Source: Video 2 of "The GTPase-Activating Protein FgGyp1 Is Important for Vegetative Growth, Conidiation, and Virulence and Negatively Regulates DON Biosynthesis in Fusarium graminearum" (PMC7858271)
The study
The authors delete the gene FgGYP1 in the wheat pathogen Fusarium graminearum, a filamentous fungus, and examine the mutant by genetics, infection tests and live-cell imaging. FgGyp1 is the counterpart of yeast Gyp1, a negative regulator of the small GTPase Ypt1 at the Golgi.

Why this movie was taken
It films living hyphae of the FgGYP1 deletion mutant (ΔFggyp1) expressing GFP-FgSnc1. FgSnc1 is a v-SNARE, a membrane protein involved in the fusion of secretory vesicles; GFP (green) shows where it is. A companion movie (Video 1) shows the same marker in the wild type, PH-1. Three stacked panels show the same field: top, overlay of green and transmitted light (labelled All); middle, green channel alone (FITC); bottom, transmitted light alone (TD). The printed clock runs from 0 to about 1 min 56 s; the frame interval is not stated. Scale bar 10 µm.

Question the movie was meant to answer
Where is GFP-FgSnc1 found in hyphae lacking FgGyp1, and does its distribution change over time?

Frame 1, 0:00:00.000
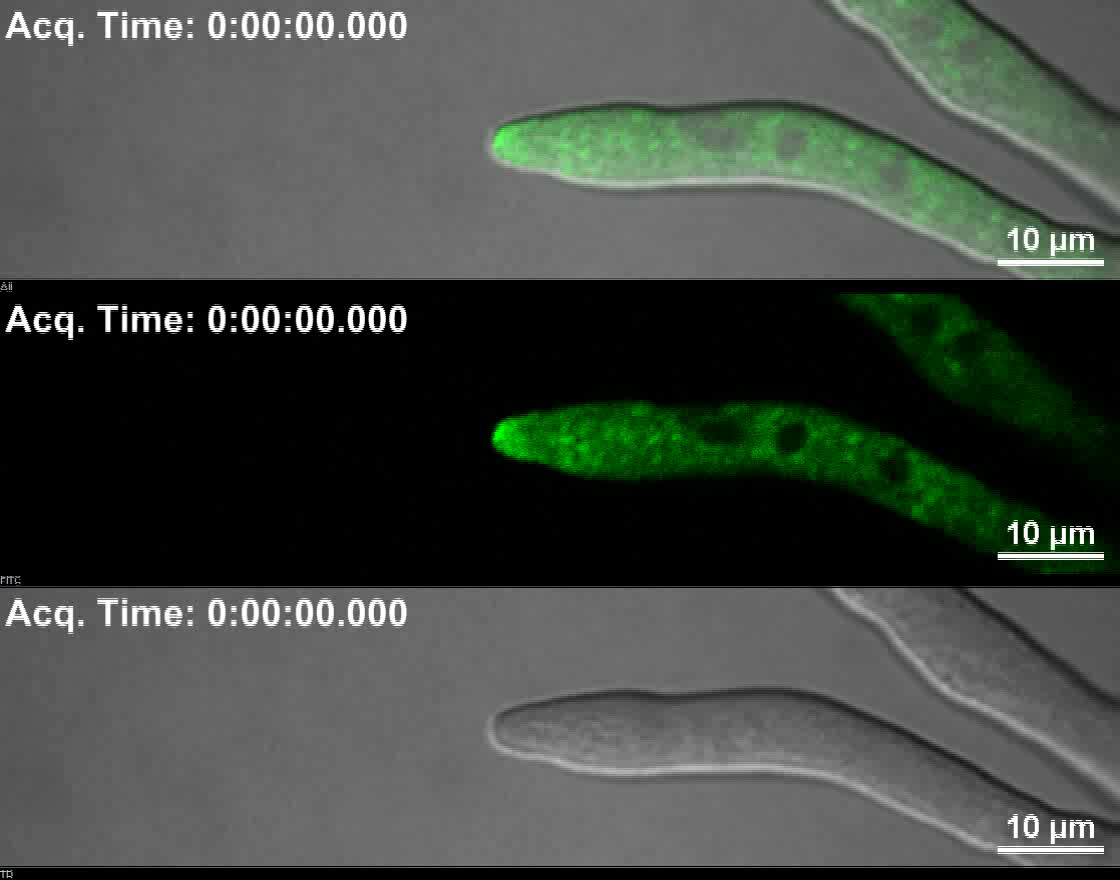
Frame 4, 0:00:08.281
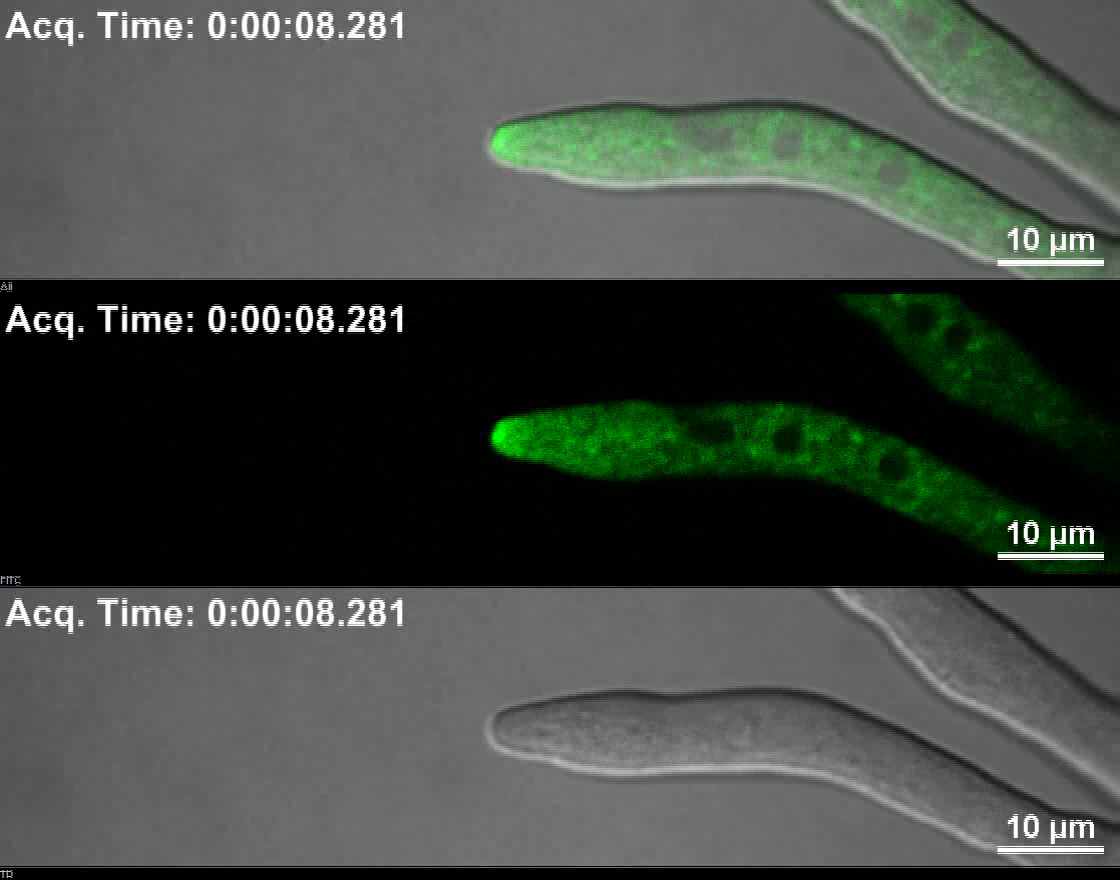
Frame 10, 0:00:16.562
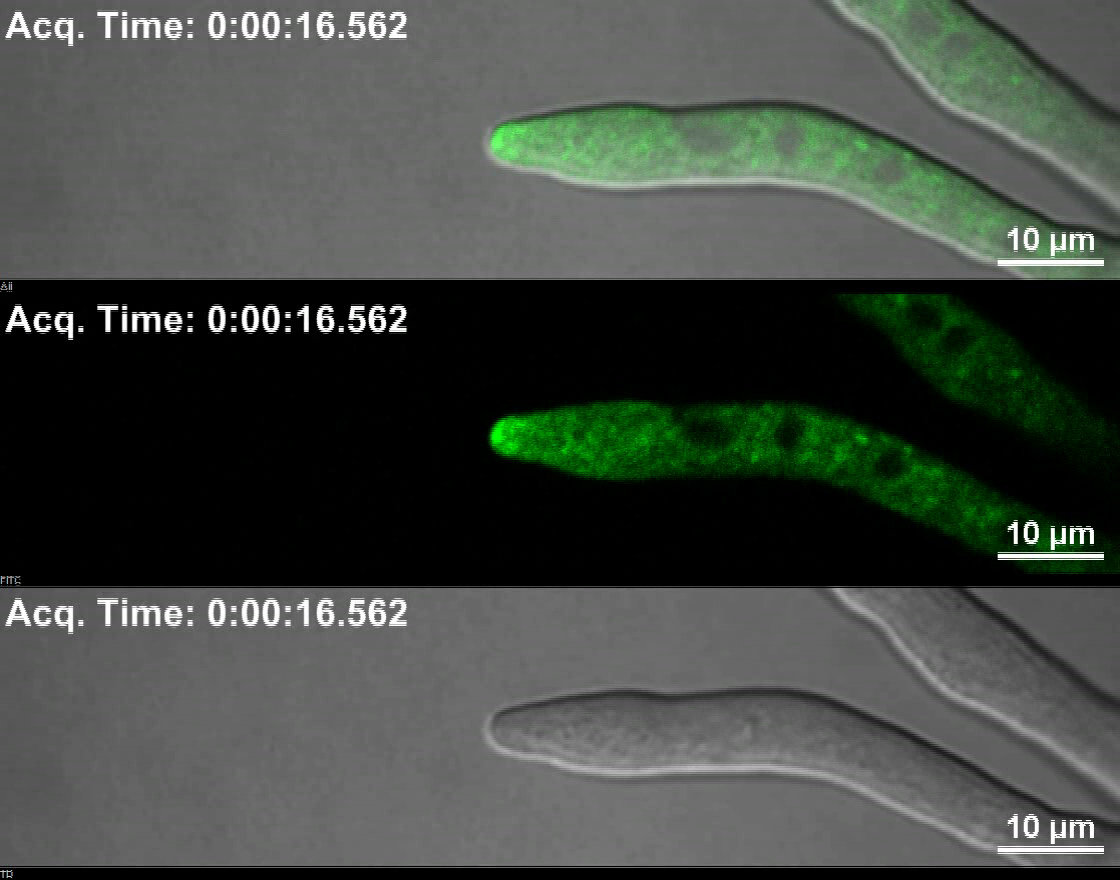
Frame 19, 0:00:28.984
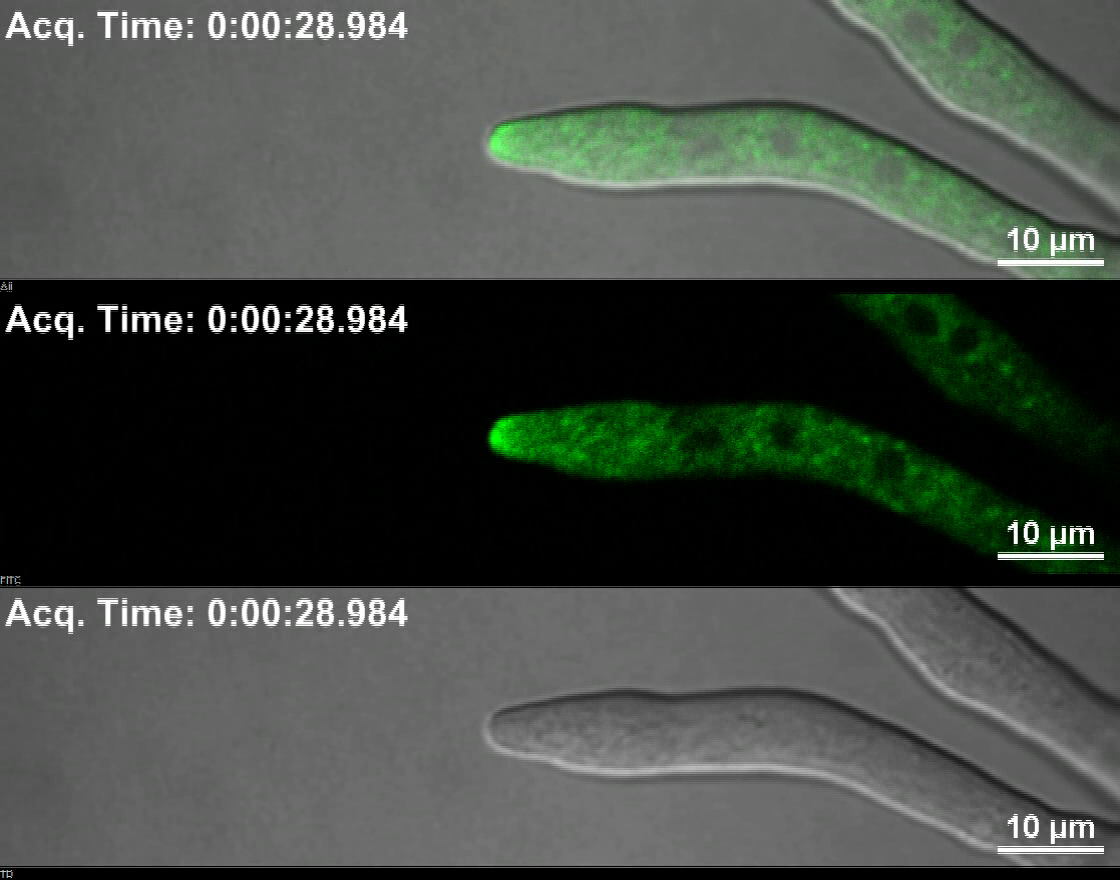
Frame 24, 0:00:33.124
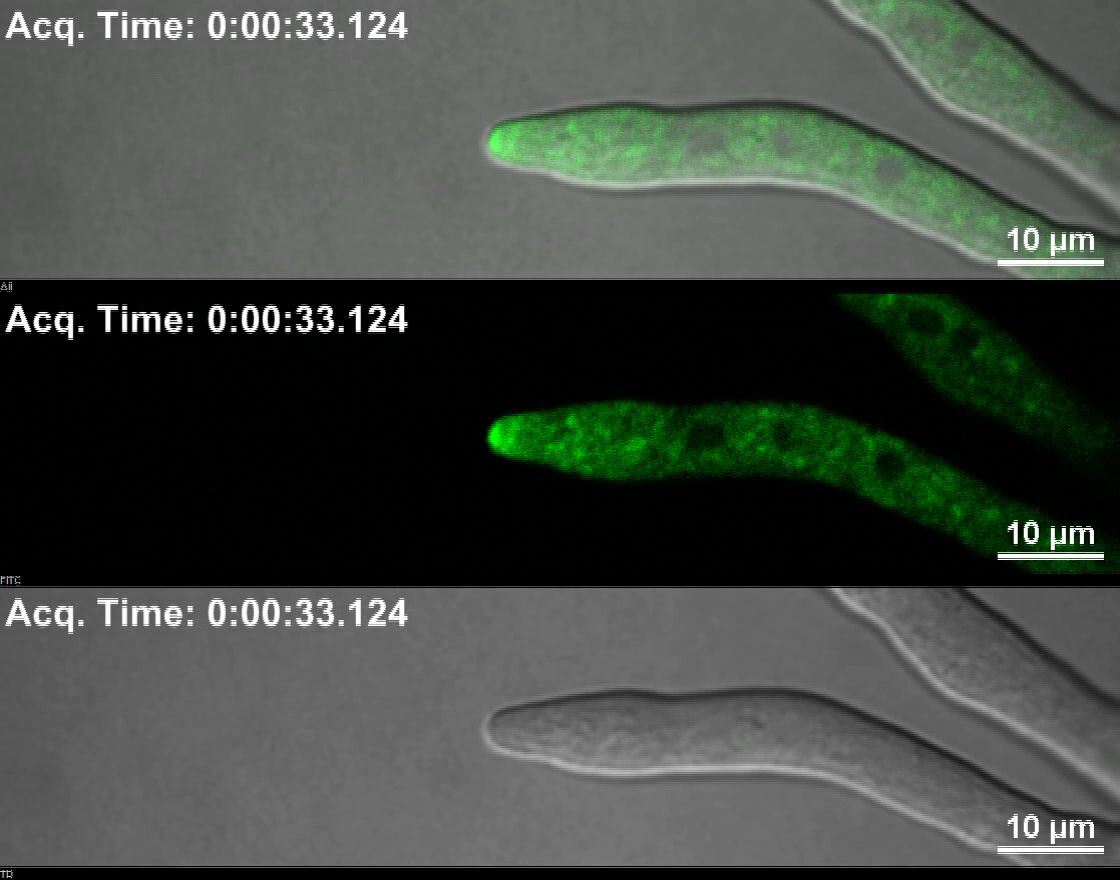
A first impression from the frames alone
FgSnc1 reaches the apex but never lines the flanks, a pattern closer to blocked than to excess Ypt1 signalling. Seen: in every acquisition GFP-FgSnc1 forms an apical cap plus puncta and haze. The flanks are no brighter than the cytoplasm. According to the notes, the wild-type companion movie has a continuous membrane line 2.5-3 times brighter than the cytoplasm. Established, as cited in the summary: dominant-negative FgRab1 removes FgSnc1 from the plasma membrane but leaves it at the tip, whereas constitutively active FgRab1 leaves the pattern normal. Inference: if losing a Ypt1 GAP simply over-activated FgYpt1, the pattern should look normal. A resemblance to the inactive form instead suggests that GTPase cycling is needed, or that FgGyp1 acts on another Rab. The missing line could come from too little supply to the flanks, excess endocytosis, or marker failing to leave the apex.

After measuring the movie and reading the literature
Secretory marker reaches tip but not hyphal sides
In three of three imaged hyphae of a wheat-blight fungus lacking the Golgi regulator FgGyp1, a secretory-vesicle protein does not outline the cell's sides, though it still gathers at both tips in view; the source paper already shows this, and why it happens was not tested.

FgSnc1 rides on secretory vesicles, enters the plasma membrane when they fuse, and is taken back in for reuse. In wild-type Fusarium it outlines the hypha and concentrates at the tip. The first reader noted that in the FgGYP1 deletion mutant the outline is missing, and argued that this resembles blocked rather than excess FgRab1 (Ypt1) signalling. No movie or figure of this paper tests that cause.

The observation is confirmed, on few cells: 3 of 3 mutant hyphae lack the flank line, two measured here and one in Figure 8, and both tips in view keep their signal. One wild-type hypha was measured. Edge-to-interior ratio is 0.97 ± 0.03 in the main mutant hypha, 1.09 ± 0.06 in the second and 3.05 ± 0.05 in wild type. Against one interior value per image, 0 of 696 mutant segments but 696 of 696 wild-type segments exceed 2. Some readings go the other way: with a local reference 7% of mutant segments exceed 1.5 and one exceeds 2, probably because of dark vacuoles. A rim below a fifth of the interior could be missed, and the mutant's lower edge is soft. The upper edge alone still shows no rim. Growth is unmatched, 0.78 against 4.5 µm/min.

None of this is new: the source paper states it and Figure 8 plots it.

The interpretation is partly supported. Its cited basis is accurate: inactive FgRab1 keeps the tip and loses the membrane, active FgRab1 looks normal. Growth agrees: inactive FgRab1 is down about 77%, active only slightly, the deletion about 70%. Losing the FgRab1 activator TRAPPIII also removes FgSnc1 from the membrane, through a recycling fault, though leaving puncta.

But the resemblance is weak evidence. Losing an AP1 adaptor subunit gives the same tip-kept, flank-lost picture. The source says yeast Gyp1's GAP activity is itself needed for Snc1 recycling, so the loss is expected. The active allele came from an introduced construct, probably beside the native gene, which limits what its normal pattern means. Action on another Rab, or a side effect of slow growth, remains open.

I favour faulty FgSnc1 sorting or recycling because FgRab1 is not switched off (about 0.5). Growth needs the catalytic residue R357, but FgSnc1 was not imaged in that mutant. What is left as new is only the explicit comparison with the FgRab1 alleles. Imaging FgSnc1 in R357K and the non-endocytosed FgSnc1-PEM in the deletion would help decide. Interest is low.

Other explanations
1. FgGyp1 acts on another Rab, e.g. FgRab8/Sec4. For: the source cites yeast Gyp1 as a Sec4 GAP, and the FgRab8 GAP FgMsb3 is also needed for FgSnc1 trafficking. Against: nothing direct; in the text read, only FgRab1 was assayed in vitro. Untested. About 0.2.
2. Slow or unhealthy hyphae, non-specific. For: 0.78 vs 4.5 µm/min, irregular mutant hyphae, same pattern in ΔFgap1σ. Against: tip advances and cap persists. No slow wild-type hypha available. About 0.22.
3. Excess endocytosis at the flanks. For: internal haze and puncta. Against: nothing measured; untested. About 0.05.
4. Focus, display scaling or a rim too weak to detect. For: softer lower edge; detection floor about 0.2x interior. Against: blur test, upper edge alone 0.99, second hypha, printed line scan. About 0.03.

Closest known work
Nearest: PMC7858271 (opened), same observation, strain and movie. Nearest for the interpretation: PMC8776137 (opened, text only): dominant-negative FgRab1 loses membrane and septum FgSnc1 but keeps the tip; active form like wild type; proposes an FgGyp1-FgRab1 cascade. In the passages read it does not ask why GAP loss resembles the inactive form.
PMC12578332 (opened): TRAPPIII (FgRab1 GEF) loss, FgSnc1 in puncta, PEM form normal; FgRab1-GTP restores growth.
PMC9962196 (opened): ΔFgap1σ, tip kept and flank lost; same pattern, different gene.
PMC10252874 (opened): review repeating the FgRab1 result.
Yeast Gyp1/Snc1 primary papers were not found; known only through the source's Discussion.
Left as new: only the explicit sign comparison (GAP loss resembles inactive, not active, FgRab1), an inference from two published results, plus numbers for this movie.

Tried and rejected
Focus blur, tilt (upper edge alone), saturation, display scaling (within-image ratios), repeated frames (none among the 29), local rim patches (local vs global reference), missed weak rim (synthetic rim; not excluded below about 0.2x). First scale-bar measurement failed and was redone (106 px). Figure 5C of PMC8776137 could not be viewed as an image.

